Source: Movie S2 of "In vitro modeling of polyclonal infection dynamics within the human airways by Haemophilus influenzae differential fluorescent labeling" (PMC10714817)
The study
The authors build fluorescent and bioluminescent labelling plasmids for H. influenzae and use labelled strains to study mixed biofilms and infection of cultured human airway epithelial cells, alone or in mixtures.

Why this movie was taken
It is a single-strain infection, filmed alongside another single-strain infection and two co-infections. Living A549 human alveolar epithelial cells were loaded with LysoTracker Deep Red (shown white; acidic compartments) and given strain 86-028NP carrying the GFP plasmid pRSM2211 (green; bacteria), about 30 bacteria per cell. Single-plane confocal images, 20× objective, 37°C, 5% CO2, every 30 s for about 1 h; imaging began about 10 min after adding bacteria. No clock is printed. Left: whole field, scale bar 20 µm. Right: apparently an enlargement of the red box; its bar is unlabelled, presumably also 20 µm. Drift correction was applied in the analysis, so black edges may come from image alignment.

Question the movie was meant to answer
Where are the bacteria relative to the acidic compartments, and does their overlap change over time?

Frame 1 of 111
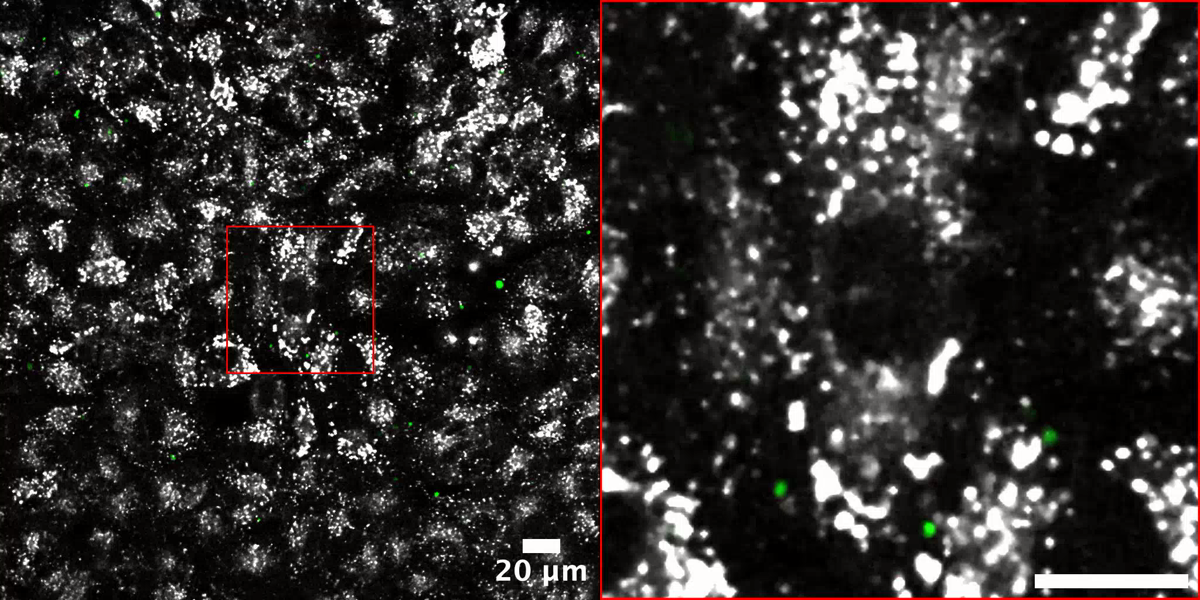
A confluent layer of A549 alveolar epithelial cells is meeting nontypeable *H. influenzae*, and the encounter is still at an early stage. Each cell runs an endocytic pathway in which incoming cargo passes into progressively more acidic endosomes and lysosomes. LysoTracker, a weak base, accumulates in these compartments, and here it shows dense clusters of vesicles in nearly every cell. The rounded vesicle-free area in the enlarged region is probably a nucleus, with acidic vesicles gathered around it.

In other work, this species adheres to epithelial cells, and a minority of bacteria are taken up, some into acidic, late-endosome-like compartments where they can survive without multiplying. The experiment asks whether strain 86-028NP reaches such compartments within about an hour.

About 10 minutes after infection, GFP-labelled bacteria are sparse and mostly scattered singly. The three clear ones in the enlargement lie near acidic vesicles, but none clearly overlaps one. They may be attached to the surface, between cells, or inside compartments not yet acidified; without a membrane marker, one optical plane cannot separate these. Far fewer bacteria appear than 30 per cell, probably because many are unattached or out of the plane. GFP also dims at low pH, so acidified bacteria could be undercounted.

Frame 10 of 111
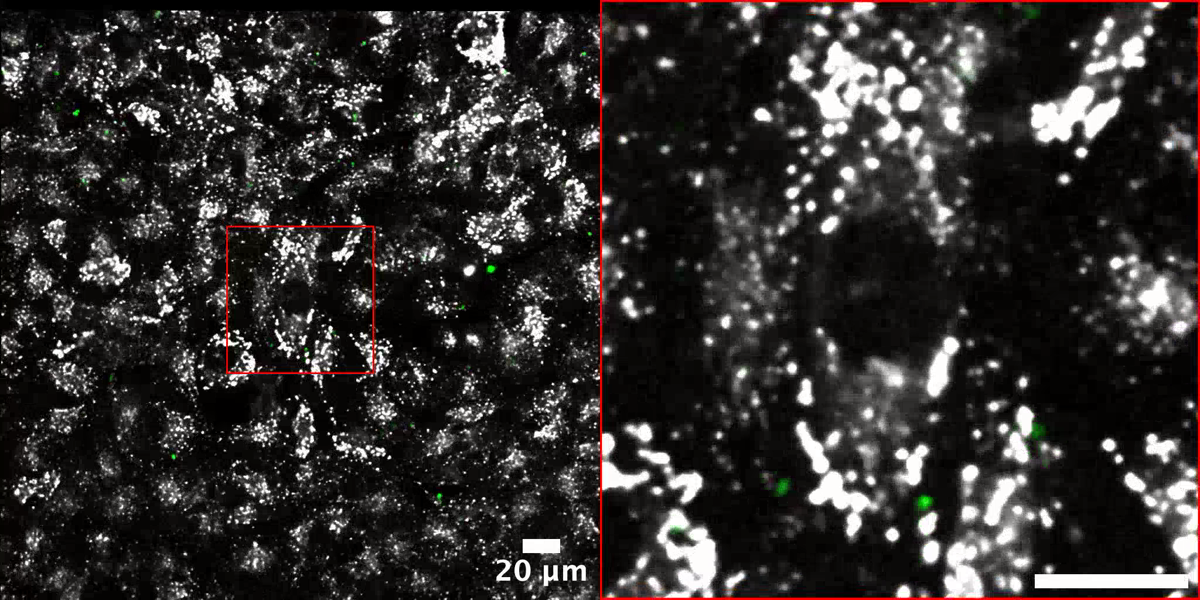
The A549 cells are actively moving their acidic vesicles, and this traffic now brings some of them against bacteria. Over about 4.5 minutes the vesicles regroup while the probable nucleus stays put. In other cells, motors carry lysosomes along microtubules in both directions, which probably explains this reshuffling.

The three bacteria behave differently. One barely moves and stays apart from acidic vesicles. Another shifts about 2 µm, and a cluster of vesicles gathers beside it. The third stays within a few micrometres at first, dips about 3 µm away, then moves about 8 µm toward the nucleus in the last minute, with an acidic vesicle touching or partly covering it. Its neighbour holds still, so this is not field drift. It may be inside the cell, perhaps in a compartment travelling with the vesicle, but surface attachment remains possible.

Its GFP fades and recovers between frames, more like movement through the focal plane than steady acidification. Faint GFP also appears over a vesicle cluster in a neighbouring cell. Contact is increasing locally, but delivery into acidic compartments is not shown.

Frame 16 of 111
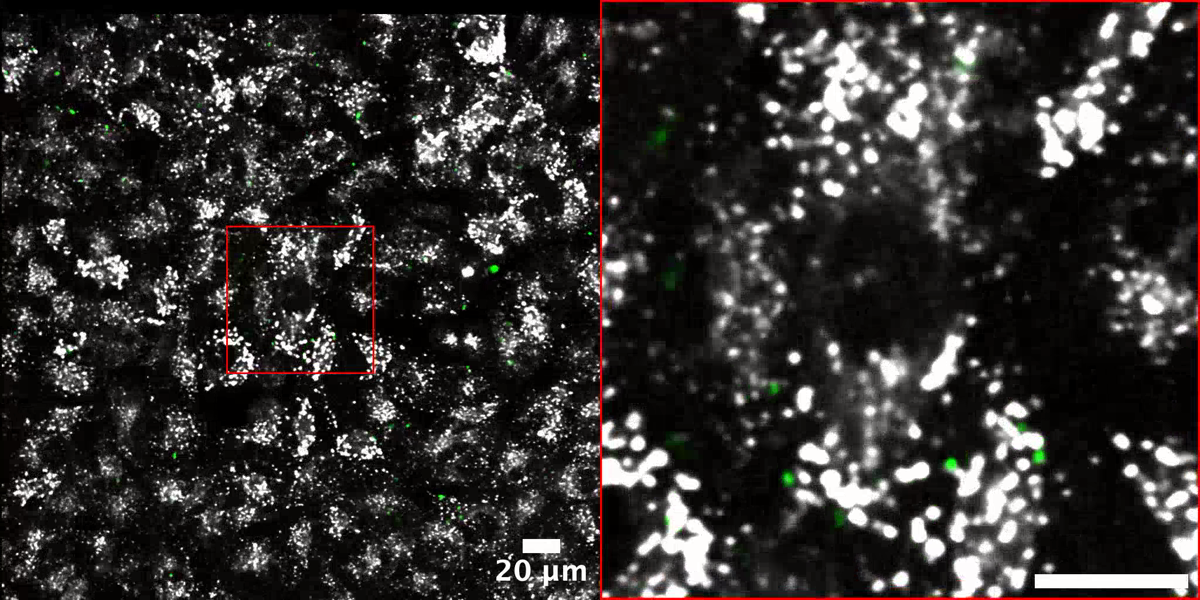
More bacteria are coming into view at the A549 layer, but their contact with acidic compartments is still brief. Over three minutes the enlarged region goes from about four GFP-labelled bacteria to eight or nine. Most newcomers are dim, and several stay nearly in place over successive frames. That is too fast for growth; they are probably settling onto cells, although the probable nucleus also loses sharpness, so a focus shift could reveal some.

The near-stationary bacterium is touched by an acidic vesicle for about a minute, then lies just beside it. The bacterium that had been moving toward the nucleus, if it is the same one, jumps on by about 6 µm within 30 seconds, leaves its adjoining vesicle behind, drifts back 3-4 µm and then lingers. Parting from the vesicle weakens my suggestion that the two were travelling together. The bacterium beside the vesicle-rich cell drifts 3-4 µm and stays against that cell's vesicles. Loosely attached bacteria jostled at the surface would fit both. Lasting overlap has not developed.

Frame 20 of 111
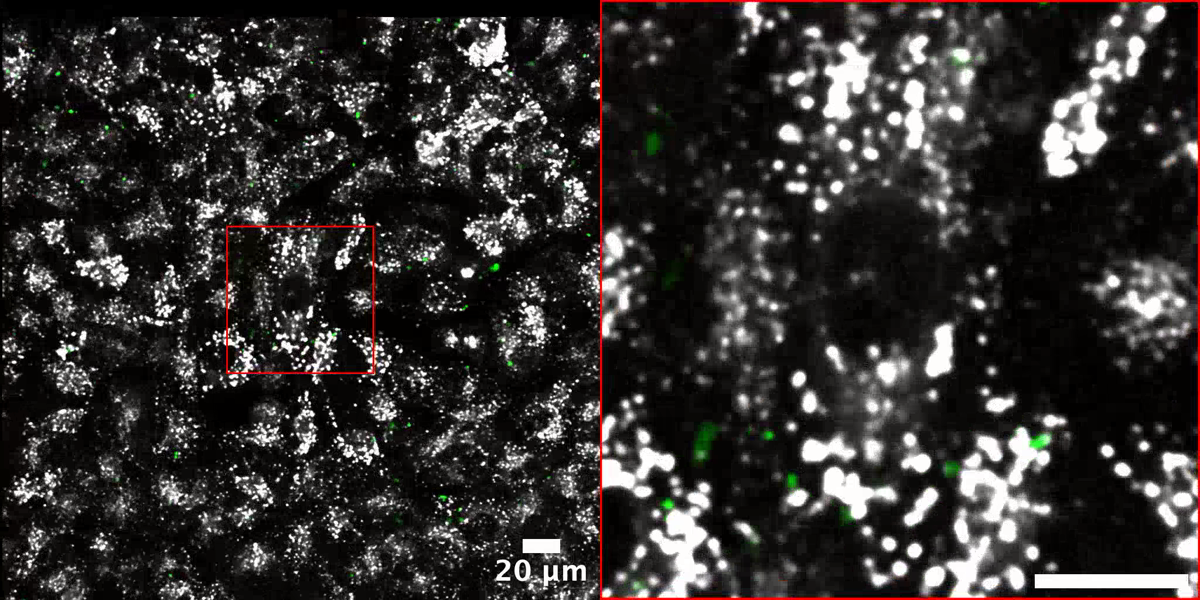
The bacteria that came into view earlier are staying with the A549 layer, which now carries them in different ways. Most remain within 1-2 µm of their places, so they are probably attached, although the rim of the probable nucleus has not become clearer and a shift in focus could still have helped reveal them.

One bacterium travels about 6 µm in a steady direction, roughly 3 µm per minute, while its neighbour barely moves. Such steady motion fits cargo transport inside the cell, drag by surface membrane, or twitching; in other work, this species makes type IV pili that can power twitching. A larger, dim GFP body, probably a small clump or out of focus, turns through about a right angle, which suggests loose attachment.

Vesicles move alongside several bacteria. GFP stays at the edge of one vesicle cluster for about a minute, and elsewhere it partly overlaps another. Contact is lasting slightly longer, but no bacterium is clearly enclosed, and one dimming bacterium is not enough to show acidification.

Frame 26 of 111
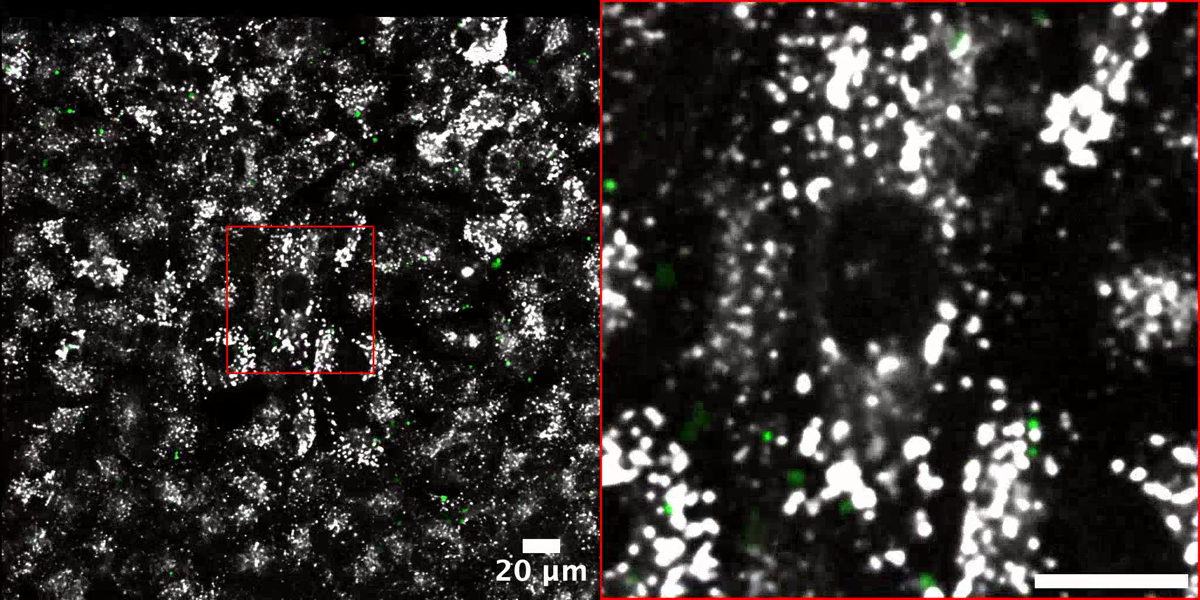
Several bacteria now hold their positions while the A549 cells keep moving acidic vesicles past them, so most contact still looks like passing traffic rather than delivery. An acidic vesicle covers part of one bacterium for about 30-60 seconds, then leaves it behind, arguing against the two sharing a compartment. The longest association is in the vesicle-rich cell to the lower left, where GFP stays within about 1 µm for three minutes as the surrounding vesicles rearrange. That bacterium could be anchored inside the cell or lie above or below the vesicles.

Others travel. One crosses about 8 µm in a fairly consistent direction, while a dim neighbour stays put. Another, if tracked correctly, covers about 15 µm, including a 6-7 µm step in 30 seconds, beside a vesicle cluster that draws into a straight-edged strip, probably along a cell margin. This uneven pace fits movement over the surface or between cells, though intracellular transport is possible. Stable acidic enclosure is still unproven.

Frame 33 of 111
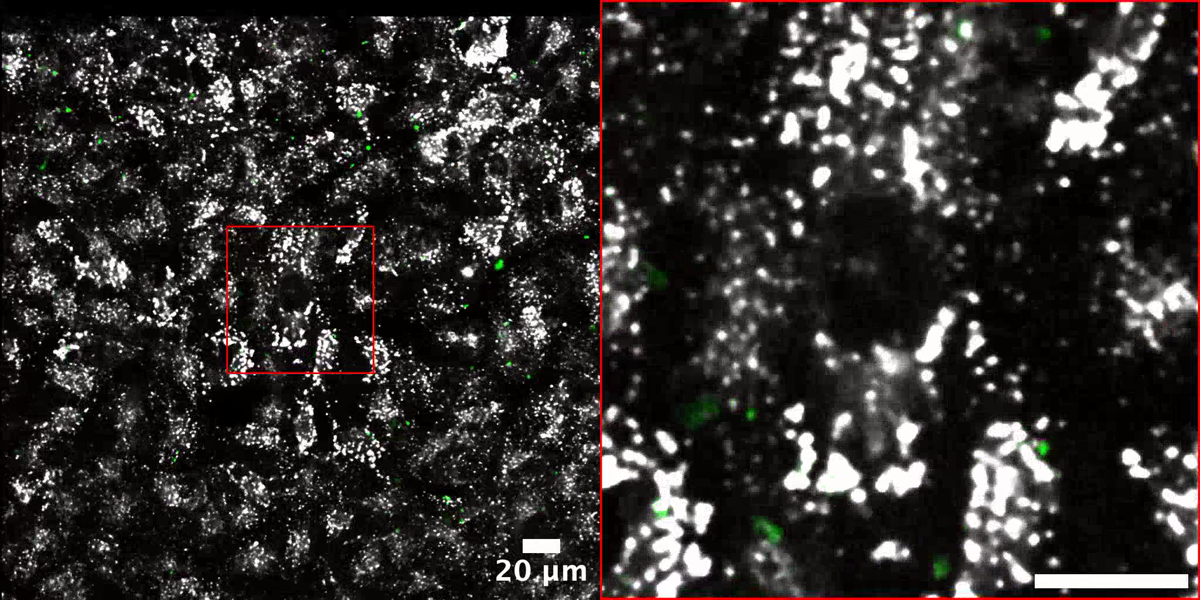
The A549 cells are now packing acidic vesicles around two bacteria below the probable nucleus, the strongest candidates so far for delivery. Both are dim and beside the vesicle cluster at first. Over 3.5 minutes vesicles close over one while the other shrinks to a trace of GFP at the cluster's edge, then within it. The cell may be fusing lysosomes with bacterium-holding compartments, with acid quenching GFP. Equally, vesicles could overlie the bacteria, saturated LysoTracker signal could mask weak GFP, or the bacteria could have left the plane.

In the vesicle-rich cell at lower left, one bacterium keeps its place and its GFP, extending that association to about 6.5 minutes.

Elsewhere, contact still does not mean capture. A bacterium beside the vesicle strip wanders about 10 µm, touches a vesicle, then returns roughly 8 µm within a minute without it. This reversal suggests loose attachment or movement between cells. Another bacterium stays at the strip's margin without entering it.

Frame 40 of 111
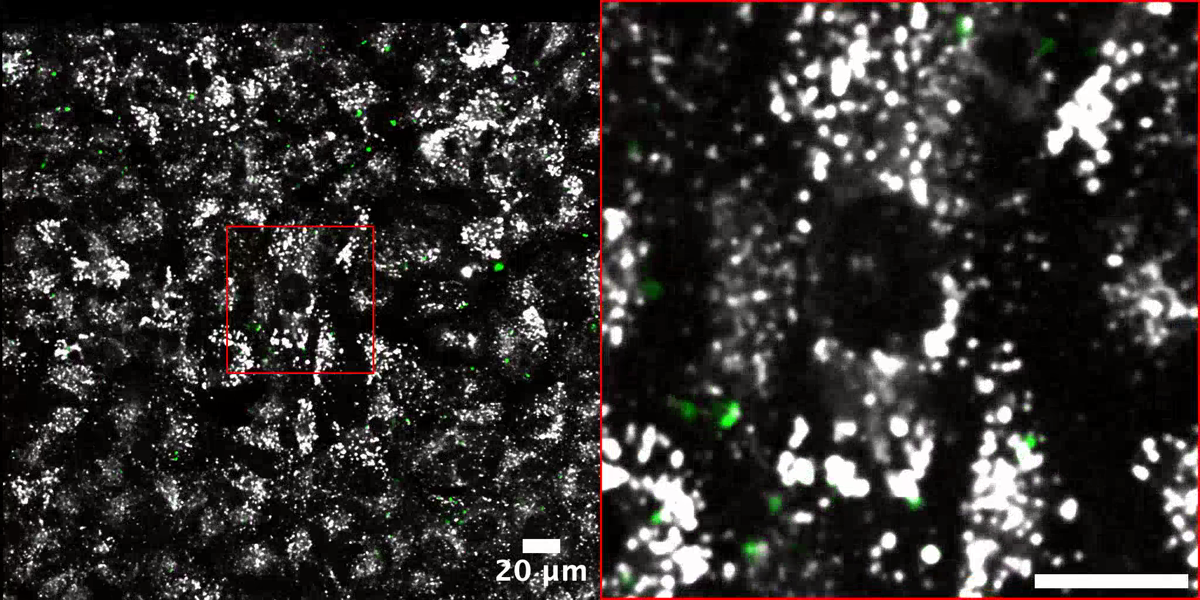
The A549 cells have not kept the two bacteria below the probable nucleus clearly enclosed. GFP reappears at two sites along that vesicle cluster within 30 seconds, then flickers at its lower edge and is nearly lost again. This weakens my reading of progressive acid quenching; masking by passing vesicles or movement through the focal plane fits better.

Other bacteria are regrouping. A dim pair below the cell separates to about 6 µm, too quickly for growth and division, so these were probably loosely associated cells. To the left, a bacterium emerges from beside the dim clump and joins its neighbour; an acidic vesicle touches it early and again at the end.

Another travels about 9 µm toward the cluster and now contacts its edge. Its steady final approach could be intracellular transport, twitching or drag by surface membrane. In the vesicle-rich cell at lower left, GFP still marks the same place after about 10 minutes, the most persistent association, though enclosure remains unproven.

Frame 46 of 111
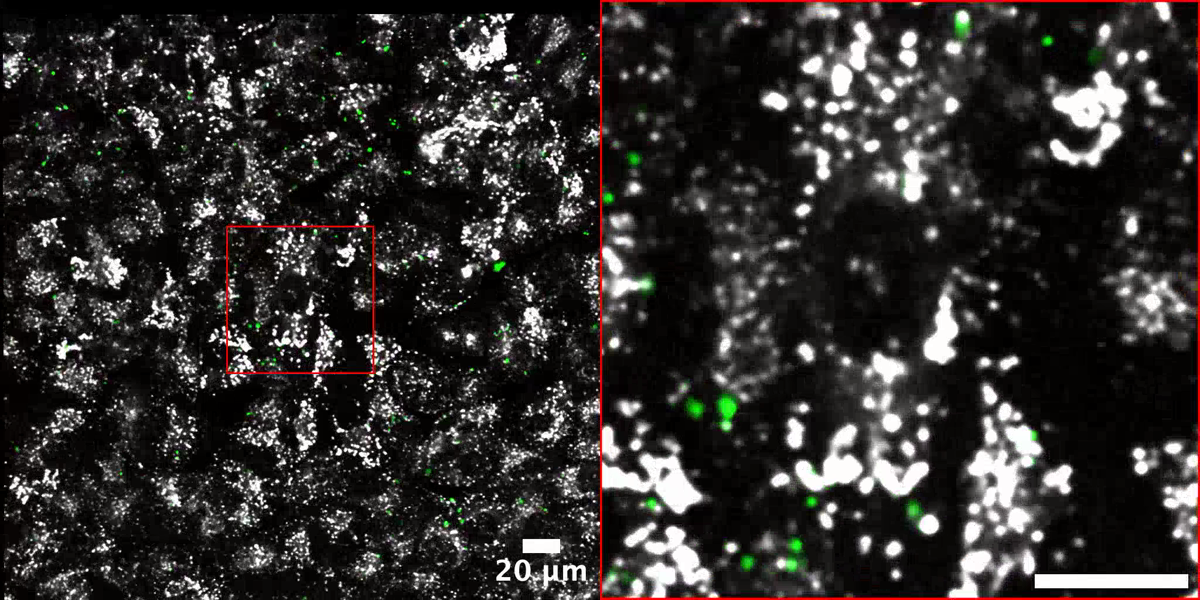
The A549 cells keep bringing acidic vesicles against bacteria, but GFP persists through most encounters, so these look like contacts rather than completed delivery. The closest involves the regrouped pair to the left: for about two minutes, one or more small vesicles stay within 1-2 µm, appearing on different sides of the brighter bacterium and partly overlapping it. This could be trafficking around an internalized bacterium, or passage beneath one at the surface.

Below the probable nucleus, a bacterium emerges from the vesicle cluster's underside and drifts about 3 µm away, further weakening acid quenching as the reason for GFP loss there. The one at the cluster's edge leaves, touches a large vesicle for about a minute, then separates.

More bacteria are also reaching the cell layer. Across the whole field, GFP bodies rise from about 50 to 75 in three minutes, far too fast for growth. Bacteria are probably settling, though a shift of the focal plane toward the cell surface could add to the count.

In the vesicle-rich cell at lower left, GFP persists after about 13 minutes, still beside rather than clearly within acidic compartments.

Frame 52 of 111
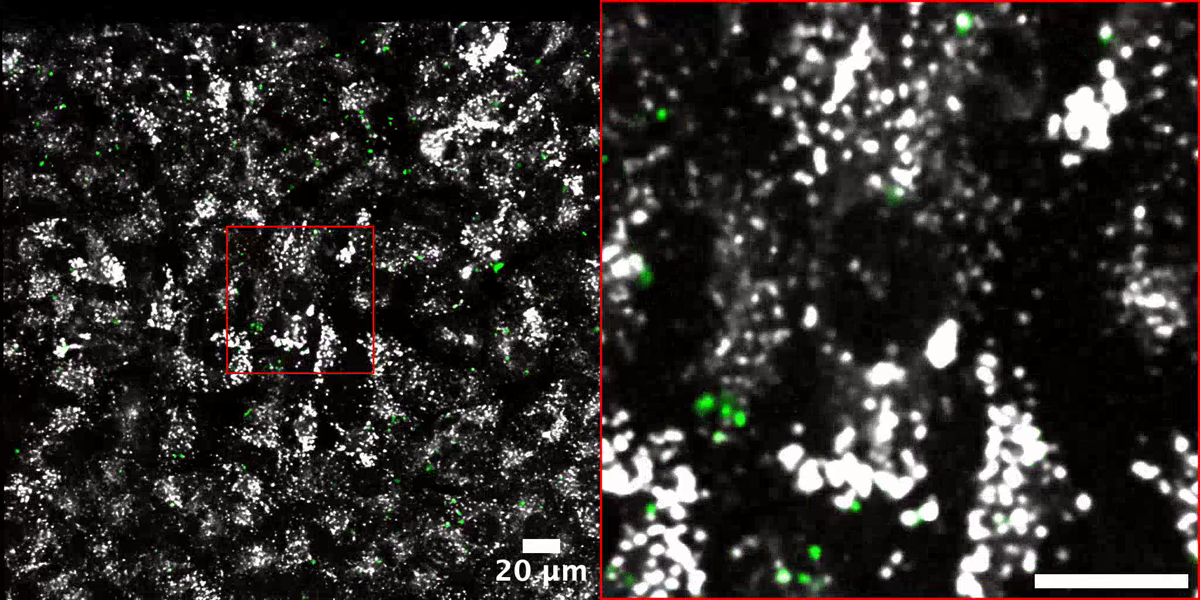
The A549 cells are now holding acidic vesicles against a few bacteria for minutes at a time. In the group to the left, a small vesicle touches or partly overlaps GFP in every frame, extending the association to about five minutes. The group also opens into three or four bodies within a minute, probably neighbours coming apart or shifting in depth; division alone is unlikely to explain it. A shared compartment is possible, but so is a vesicle lying under attached bacteria.

Below the nucleus, the bacterium that had separated from a large vesicle meets it again. Two vesicles close around it within about a minute, leaving only a trace of GFP: masking, focal movement and acid quenching all fit. Nearby, several bacteria shift 2-6 µm in a similar direction while the left-hand group stays put, suggesting local drag by the cell or its surface.

In the lower-left cell, GFP persists after about 16 minutes, with vesicles touching it but no clear enclosure.

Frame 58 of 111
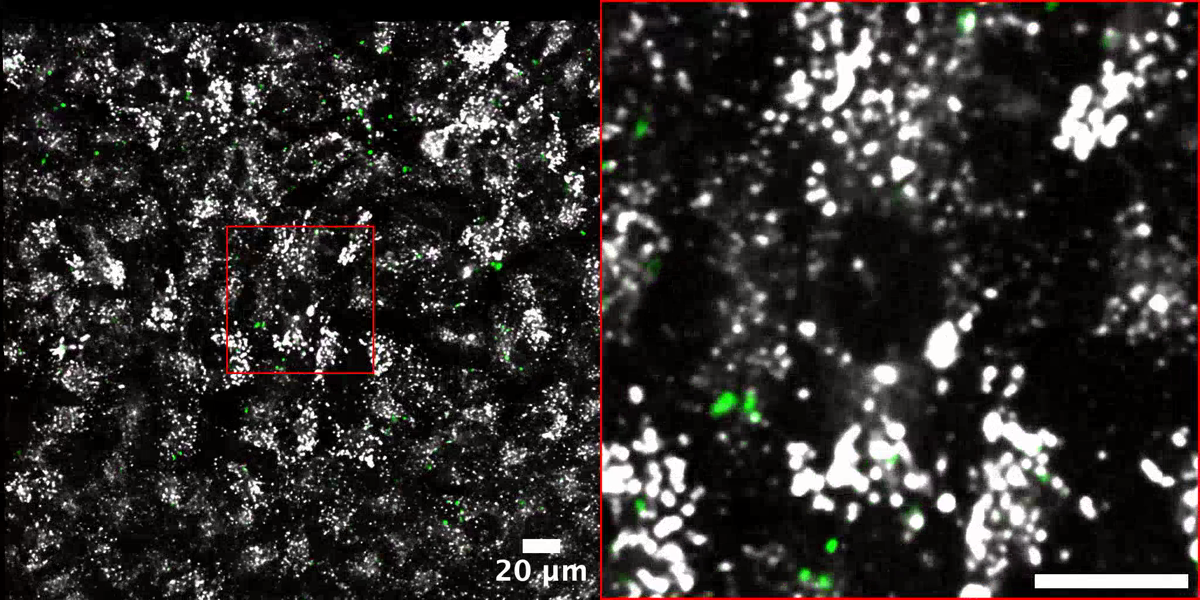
The A549 cells now provide the strongest evidence so far that some bacteria share acidic compartments. In the left-hand group, GFP and LysoTracker coincide in one small body for three minutes while it moves about 5 µm and closes on its neighbours, which shift only 2-3 µm. A vesicle merely passing beneath would be less likely to keep pace, so probably this bacterium sits in, or is tethered to, an acidic compartment. Its GFP survives, so the compartment may be only mildly acidic.

Below the nucleus, a bacterium at the vesicle cluster's underside fades from there, and GFP reappears about 5 µm further in, among vesicles that rearrange around it. This may be the same bacterium carried inward. Nearby, one of the two vesicles that met another bacterium pulls away, but the other stays against its weak GFP throughout, so this bacterium was not simply lost.

Across the whole field, GFP bodies fall by about a quarter in these three minutes, so some recent arrivals were only loosely settled or only briefly in focus. In the lower-left cell, GFP persists after about 19 minutes, still without clear enclosure.

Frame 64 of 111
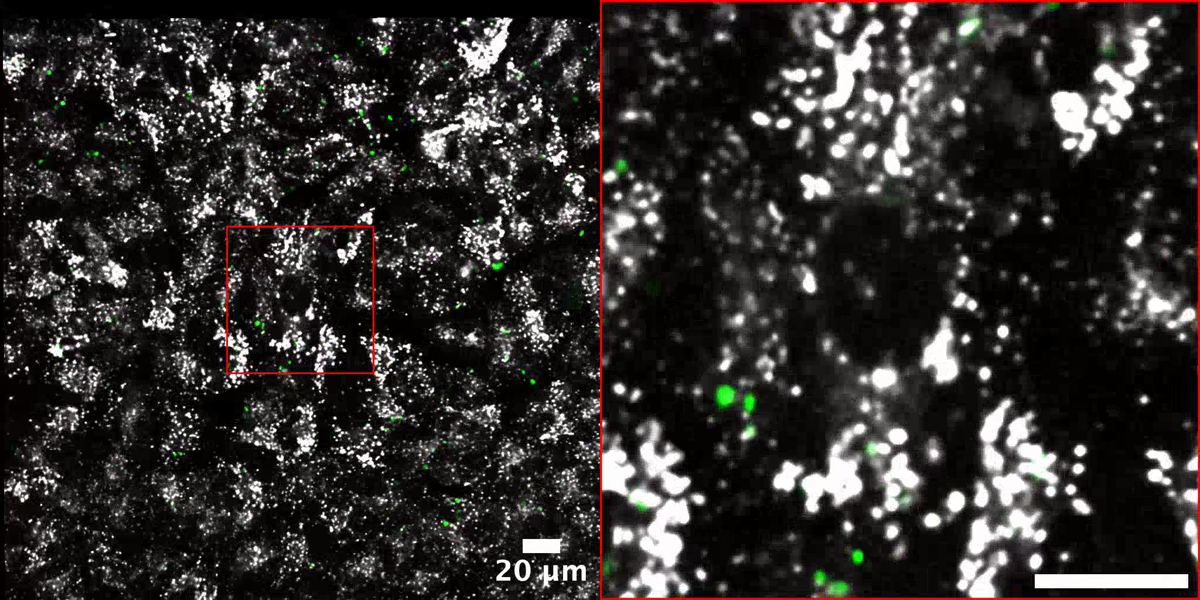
The A549 cells are still moving bacteria and acidic vesicles through the same space without clearly keeping them together. Below the probable nucleus, the brighter bacterium in the vesicle cluster is lost for about a minute, reappears nearby, then moves roughly 5 µm toward the nucleus in 30 seconds. It now occupies a gap between vesicles, its GFP intact, so masking or focal movement explains its loss better than lasting acid quenching. Intracellular transport is possible. The dimmer bacterium, which had kept an acidic vesicle at its side, leaves it within about a minute and settles into the cluster's lower part, weakening the case for a shared compartment.

In the left-hand group, close GFP-LysoTracker contact recurs, but overlap is not resolved in every frame, so the shared acidic compartment suggested earlier is neither confirmed nor excluded. GFP at the vesicle strip stays against acidic vesicles for three minutes as they rearrange. Three bacteria at the bottom shift about 3 µm together, probably dragged by one cell surface. In the lower-left cell, GFP persists after about 22 minutes, still unquenched among vesicles.

